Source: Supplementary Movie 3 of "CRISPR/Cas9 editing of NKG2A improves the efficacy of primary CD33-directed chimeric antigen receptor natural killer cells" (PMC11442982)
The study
The authors engineer primary human natural killer (NK) cells from healthy donors with a CD33-directed chimeric antigen receptor (CAR33), with CRISPR/Cas9 disruption of KLRC1 (the gene for the inhibitory receptor NKG2A), or with both, and test them against acute myeloid leukaemia cells.

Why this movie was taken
It is one of a set of live-cell co-culture assays comparing leukaemia cells alone, non-transduced NK cells and the modified NK cells. By caption and file order this one is the KLRC1-knockout NK cells without the CAR; no label in the frames confirms the condition. NK cells are unstained; OCI-AML2 leukaemia cells express GFP (green when viable). Annexin V dye (red) labels apoptotic cells. Effector-to-target ratio 0.5:1. Single panel, phase contrast with fluorescence overlay, IncuCyte S3, 10x objective, 26.5 h; the methods give one image every 30 min, but the file has only 39 frames. The clock is printed at bottom right. Scale bar 400 µm; field 1.66 x 1.18 mm.

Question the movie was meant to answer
What happens to the leukaemia cells over time, in number, Annexin V signal and arrangement, when cultured with these NK cells?

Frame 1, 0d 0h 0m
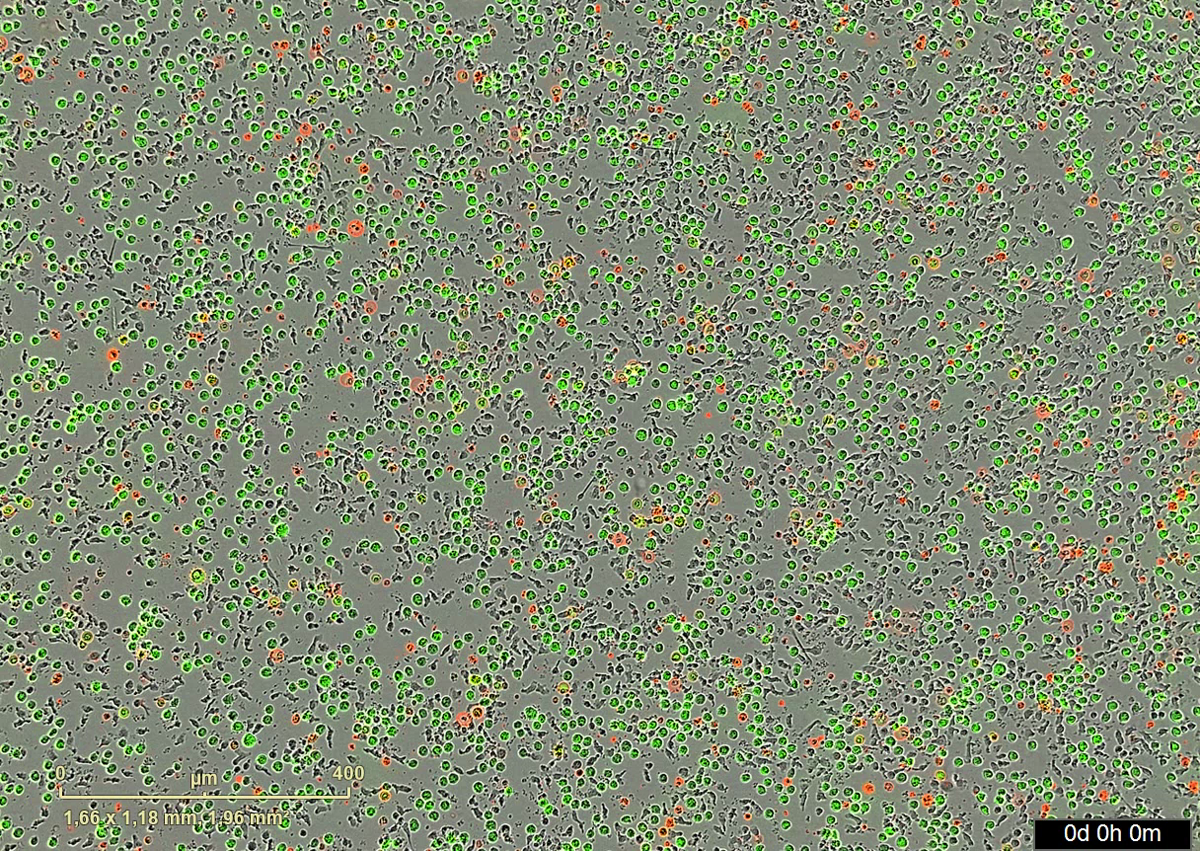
The system is a mixed culture of two human blood cell types, OCI-AML2 leukaemia cells and primary NK cells, which by file order lack NKG2A. An NK cell crawls over potential targets and weighs activating signals, such as those through NKG2D or DNAM-1, against inhibitory ones. NKG2A, paired with CD94, normally restrains it when it binds HLA-E, which interferon-γ from activated NK cells can raise on leukaemia cells. Without a CAR, these cells depend on natural recognition, so the experiment probes how far removing that brake lets them kill. A successful contact delivers perforin and granzymes; the dying target exposes phosphatidylserine, which binds Annexin V, and loses GFP as its membrane fails.

At the first image the leukaemia population is largely viable: round, GFP-bright cells lie singly or in small loose groups across the well. Smaller, unstained cells, many elongated and polarised as motile NK cells are, lie among them, so contacts are already plentiful. A minority of cells bind Annexin V. Those that also carry GFP are probably leukaemia cells in early apoptosis; those without it could be dead leukaemia or NK cells. This starting death may reflect handling or killing before imaging began, and one frame cannot separate them.

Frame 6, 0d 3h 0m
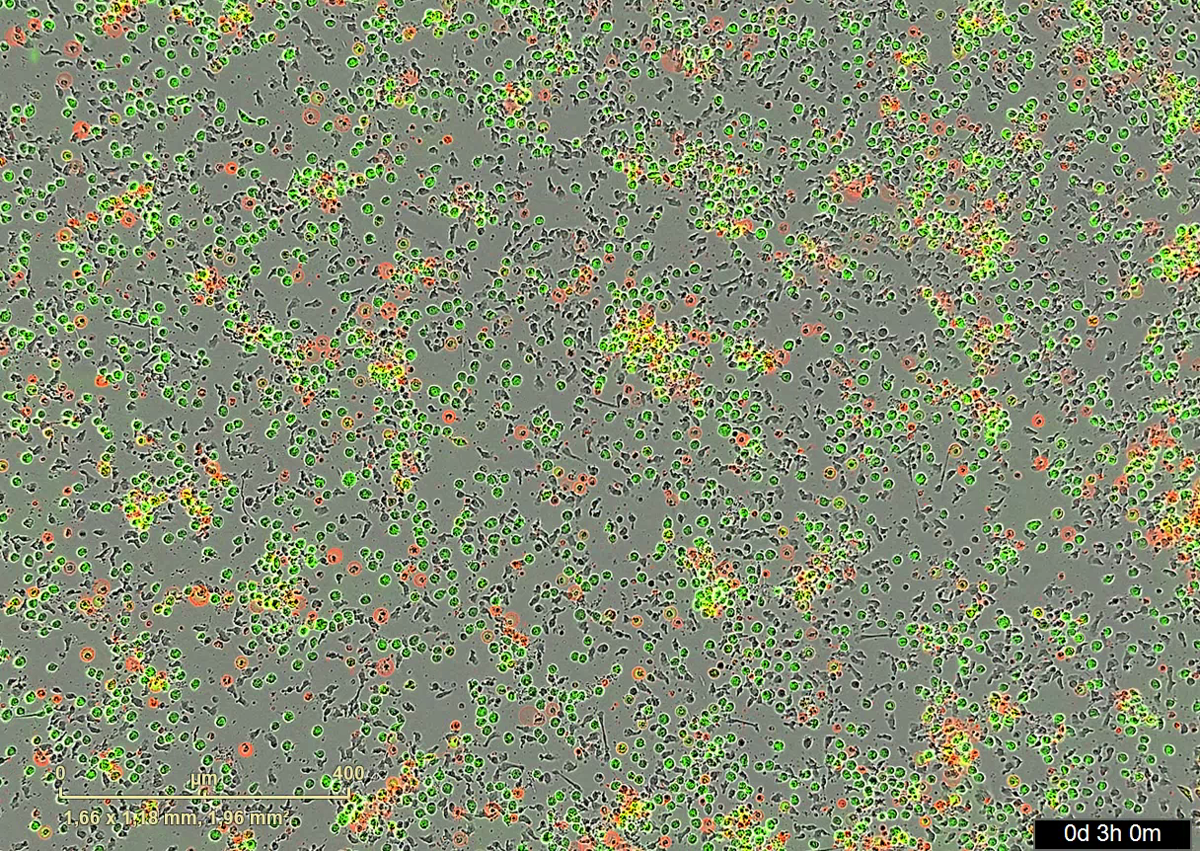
The NK cells and leukaemia cells are gathering into mixed clusters, and death is concentrating there. Small aggregates stand out by 1.5 h and are larger and more numerous by 3 h, while the ground between them empties. Motile NK cells probably build them by holding targets through LFA-1 binding to ICAM-1 and towing them into other cells; chemokines from activated NK cells could recruit more. Leukaemia cells sticking to one another or drifting together could contribute, which the leukaemia-only culture would test.

Annexin V has risen mainly inside the clusters, often together with GFP, as expected of leukaemia cells that expose phosphatidylserine before their membranes fail, though stacked cells can falsely overlap the two signals. This timing fits granzyme-driven killing, which can act within an hour or two of contact. Most leukaemia cells outside the clusters remain GFP-bright and Annexin V-negative, so killing is still local and their number has not clearly fallen.

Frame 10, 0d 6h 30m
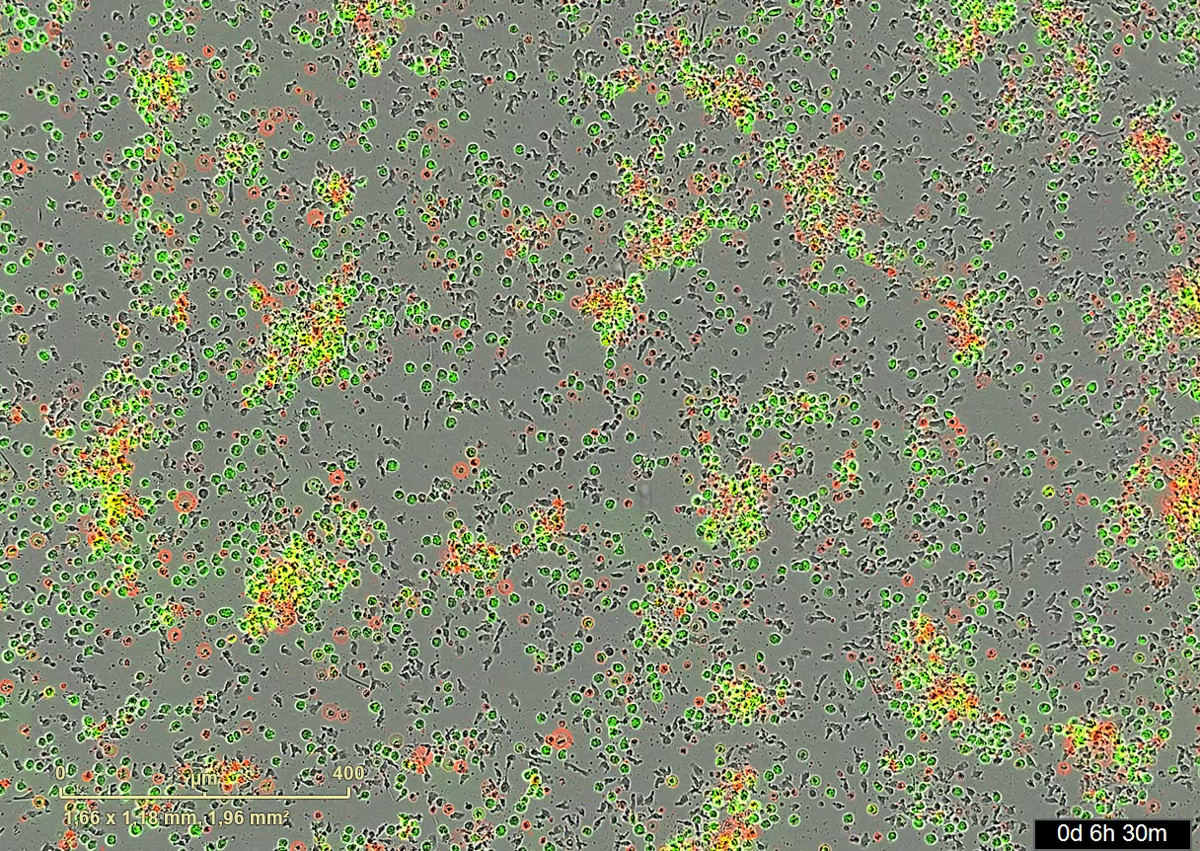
The mixed clusters are coarsening: small aggregates join into fewer, larger and denser ones, separated by wider cell-poor ground. They are mobile and loosely bound, changing outline and position within 30 min between 3 and 4.5 h, and are more compact after the two-hour gap in the clock to 6.5 h. Such fast remodelling fits active pulling by crawling NK cells, which turn a short search into repeated contacts with crowded targets. Many elongated, unstained cells still roam between clusters, so much of the effector pool is probably still searching.

Annexin V is now concentrated within the clusters, mingled with GFP. Some of this is probably new killing, but clusters may also sweep up cells that were already dying, since Annexin V-positive cells have become sparser outside. Many clustered leukaemia cells stay GFP-bright, so contact has not meant prompt death. Free leukaemia cells have thinned, largely through gathering; stacking hides any real loss.

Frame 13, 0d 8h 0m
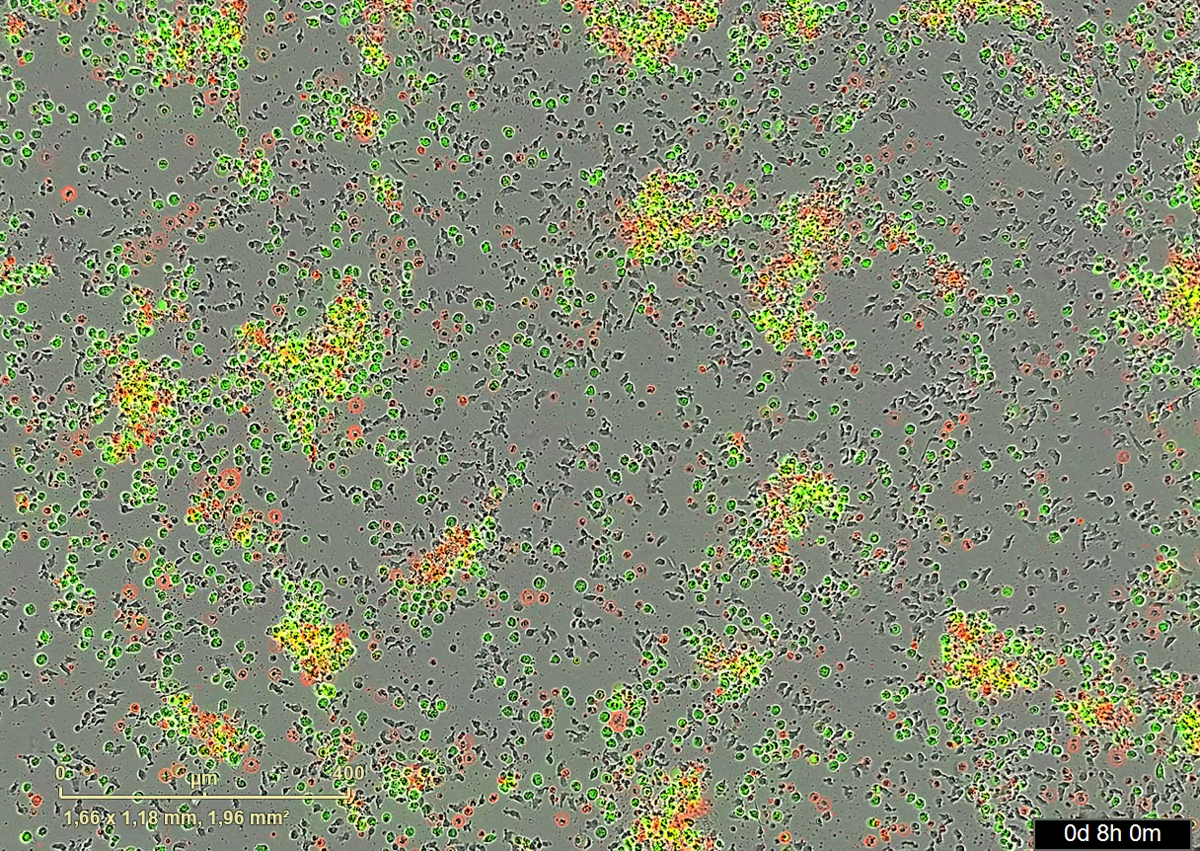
The clusters are in dynamic exchange: over 90 minutes they travel, reshape, join and part. Two neighbours in the upper middle of the field merge by 7.5 h and are largely distinct again at 8 h, so the coarsening I described earlier is partly reversible. Nearby clusters shift by roughly 100 µm in different directions, which argues against a simple plate shift. NK cells crawling and pulling on shared targets would produce this, although local fluid motion could also carry weakly attached cells. Such turnover would let NK cells meet fresh targets.

Death remains patchy within the clusters. Annexin V-positive cells crowd some cores or flanks, while GFP-bright, Annexin V-negative leukaemia cells sit beside them, often at the edges. These survivors may be recent arrivals, or may resist natural recognition even without the NKG2A brake. Annexin V shows no clear net rise, and many viable leukaemia cells remain both clustered and free, so killing is incomplete and any fall in their number is still unproven.

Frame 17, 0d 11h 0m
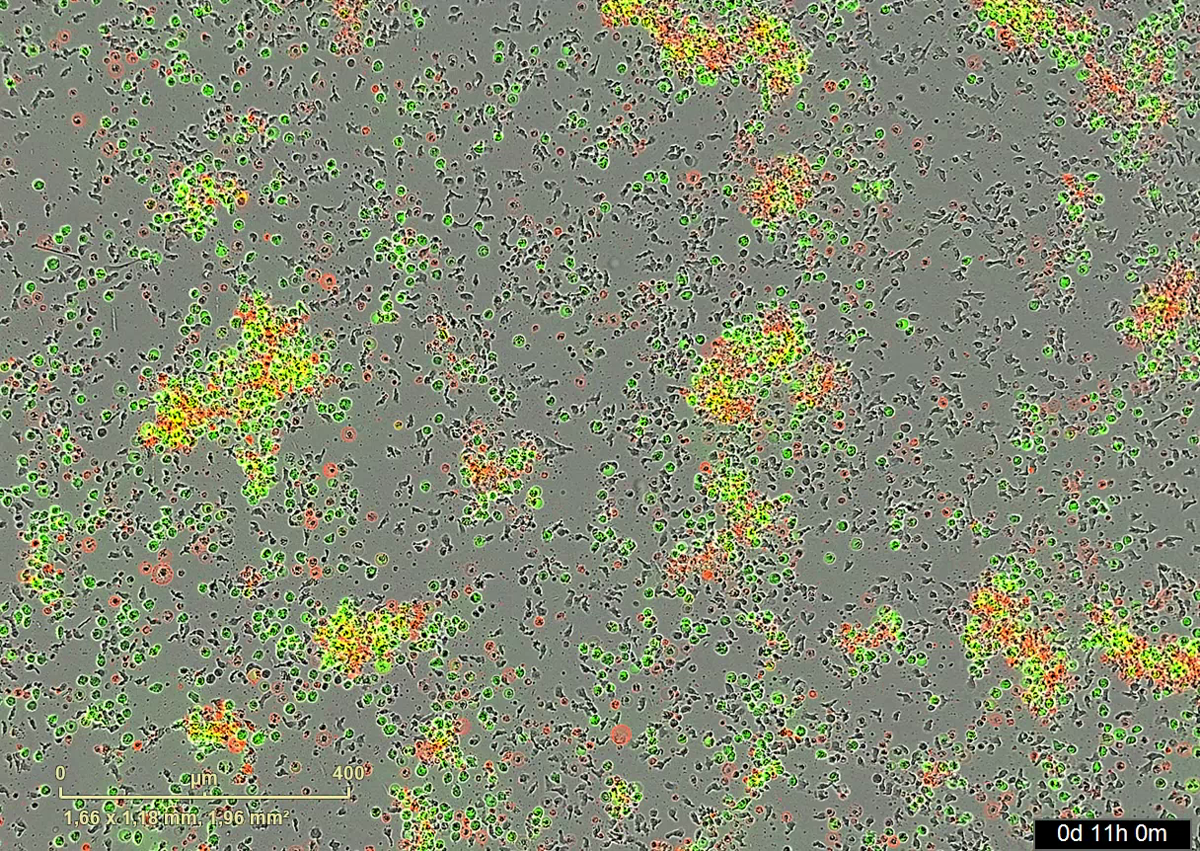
The mixed clusters keep cycling between break-up and fusion, now with larger products. On the left, two clusters loosen and split into several pieces by 9.5-10 h, and by 11 h most of that material forms one large, dense, branched aggregate. In the upper middle, the neighbouring pair fuses by 9 h, stretches out by 9.5 h and separates again by 10 h. Adhesion is therefore strong enough to gather cells but weak enough to yield, probably because NK cells bind, pull and release targets. In microwell imaging with other targets, IL-2-activated NK cells stayed attached for nearly two hours on average and sometimes dragged targets along (PMC3945532); single contacts cannot be resolved here.

Viable leukaemia cells are now being lost, not only gathered. Between 8 and 11 h isolated GFP-bright cells fall by about 15% and the total area carrying GFP by about 10%, although the clusters cover no more ground; denser stacking could hide part of the remainder. Annexin V stays level, as expected if newly dying cells replace dead ones that break up. GFP-bright, Annexin V-negative leukaemia cells still border the clusters and lie free among many elongated NK cells, so killing has begun to show but is far from complete.

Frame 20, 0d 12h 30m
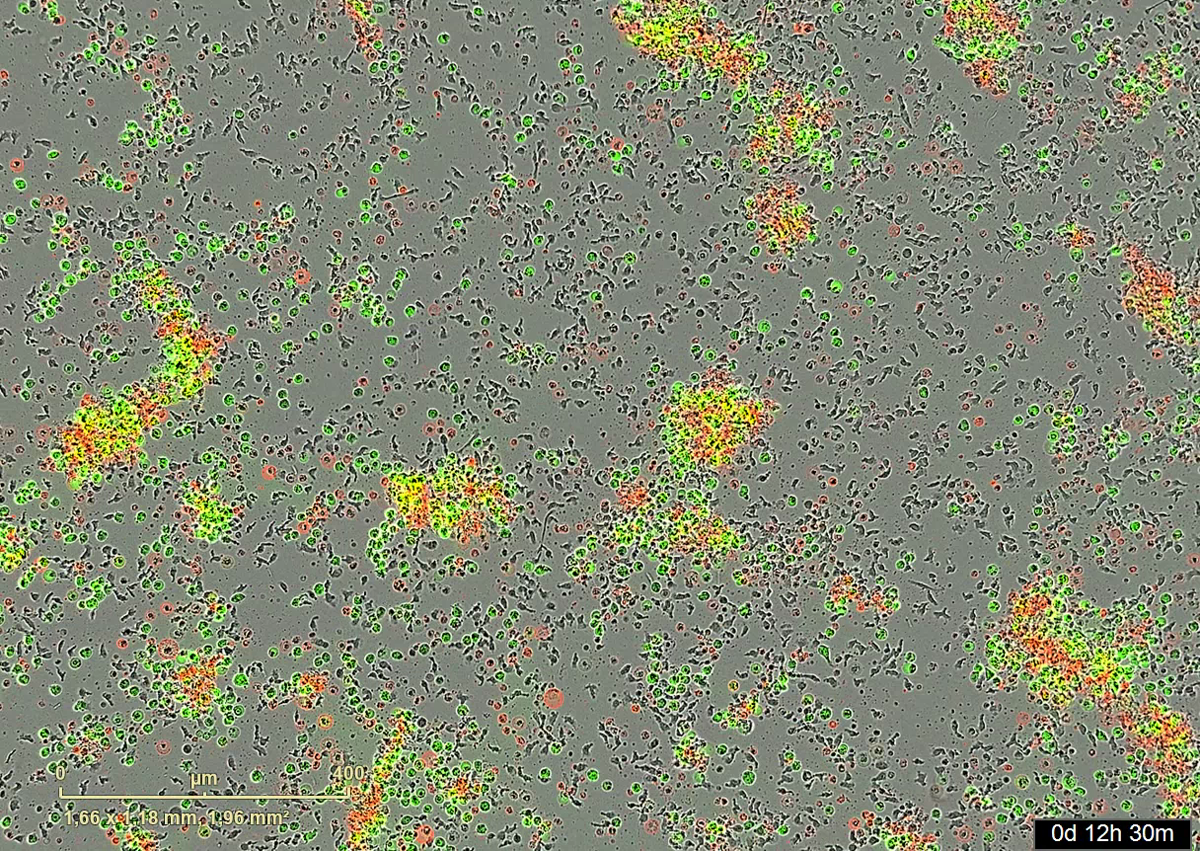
The mixed clusters are now fusing more than they separate, while the joined masses keep reshaping. A cluster at the lower left travels roughly 200 µm over 90 min and meets a smaller one by 12 h; at 12.5 h they form one body. That is about 2 µm/min, within the crawling range known for lymphocytes, so NK traction could drive it, although drift remains possible. Two lower-right neighbours also join, and the looped cluster near the centre closes into a compact mass. On the left, the branched aggregate sheds a small GFP-rich lobe by 11.5 h and stretches into an arc, so adhesion still yields under pulling. The shed lobe stays largely GFP-bright with little Annexin V, so leukaemia cells can leave a death-rich aggregate still viable.

Viable leukaemia cells keep disappearing meanwhile. Isolated GFP-bright cells fall by another 15% or so in 90 min and the GFP-carrying area by about a tenth, while the clusters cover the same area. Inside them, Annexin V-dominant material now exceeds GFP-dominant material, a balance that was even at 8 h. Total Annexin V stays level, so it probably reflects turnover, with dead cells breaking up about as fast as new ones label. Many free leukaemia cells remain GFP-bright.

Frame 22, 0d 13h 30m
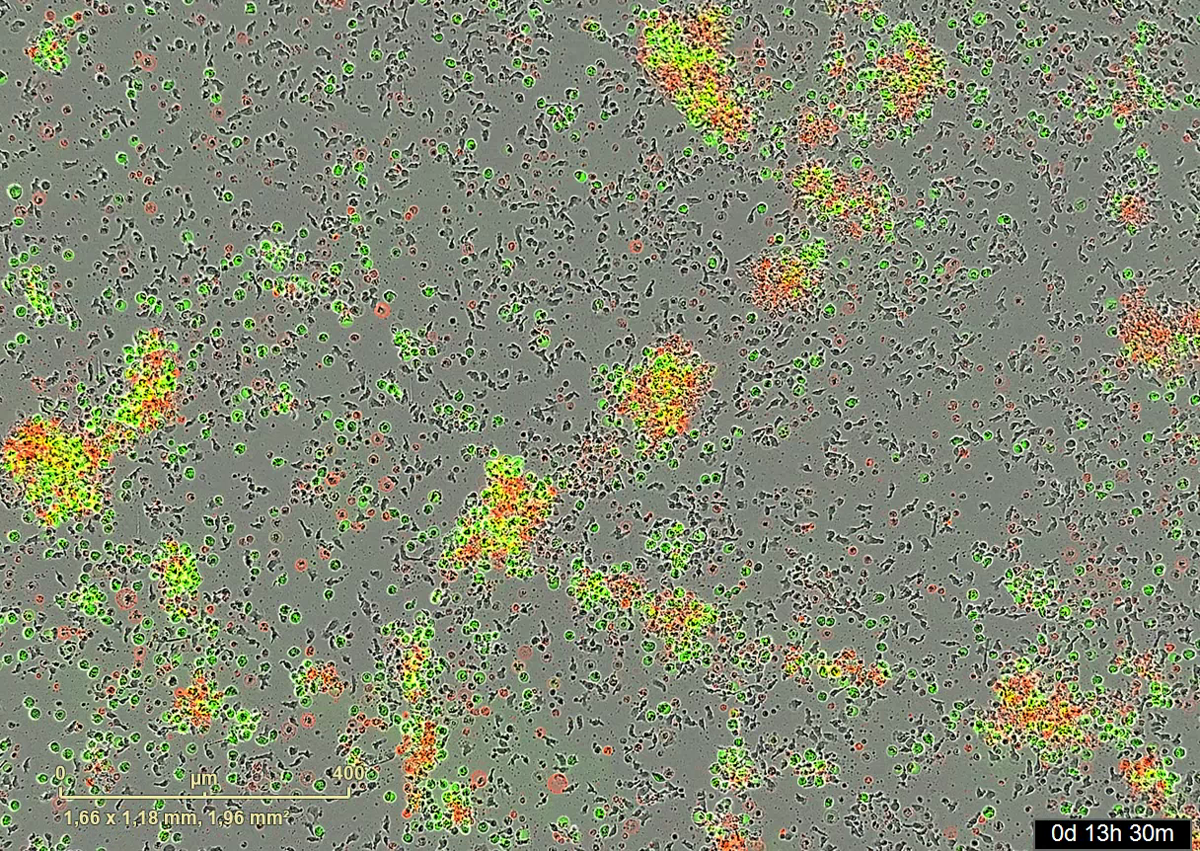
The mixed clusters are swapping partners, so the trend toward fusion I described at 12.5 h has not held. In the upper part of the field, a middle cluster leaves its left neighbour, bridges to the right one by 13 h and stands apart by 13.5 h. The fused lower-right mass also separates into a larger and a smaller body. On the left, the arc instead contracts into two dense bodies joined by a thin neck. Opposite outcomes within one hour suggest many local pulls, probably from NK cells gripping and releasing, more than one uniform flow, although local currents could help.

Between the two central clusters, a loose band of mostly GFP-negative cells appears, some weakly Annexin V-positive. It may contain NK cells in transit along with dead leukaemia cells that have lost GFP; these images cannot separate them. Annexin V still shows no clear net rise, and GFP-bright leukaemia cells persist at cluster edges and free, so this partner exchange has not brought a visible surge of killing.

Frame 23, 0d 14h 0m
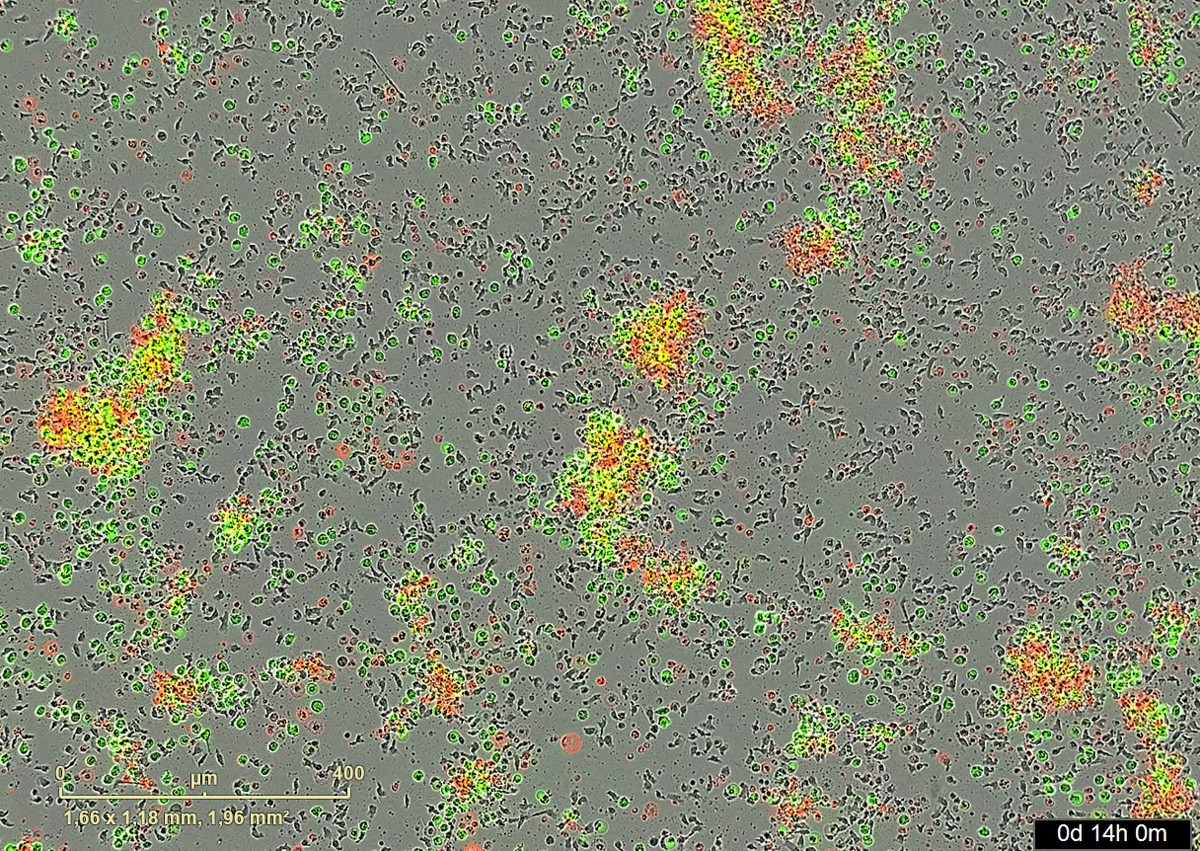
The mixed clusters are back in a joining phase, and the pieces meet as intact units. Near the centre, the left cluster crosses about 150 µm relative to the chain below it and docks onto the chain's GFP-rich end. The Annexin V-rich, GFP-poor stretch of that chain persists beside the new junction, so patches of death are carried along and the join alone need not mean new killing. On the left, the neck between the two bodies broadens, and at the upper right two aggregates become continuous.

Most clusters also share an upward shift of roughly 50 µm, so a current or stage shift probably adds to the motion. The unequal sideways movements still fit NK cells pulling locally, but 5 µm/min is fast for a whole cluster, so traction alone is doubtful.

The loose GFP-poor band has gone, either absorbed or scattered. Annexin V shows no clear net rise, and many free leukaemia cells remain GFP-bright.

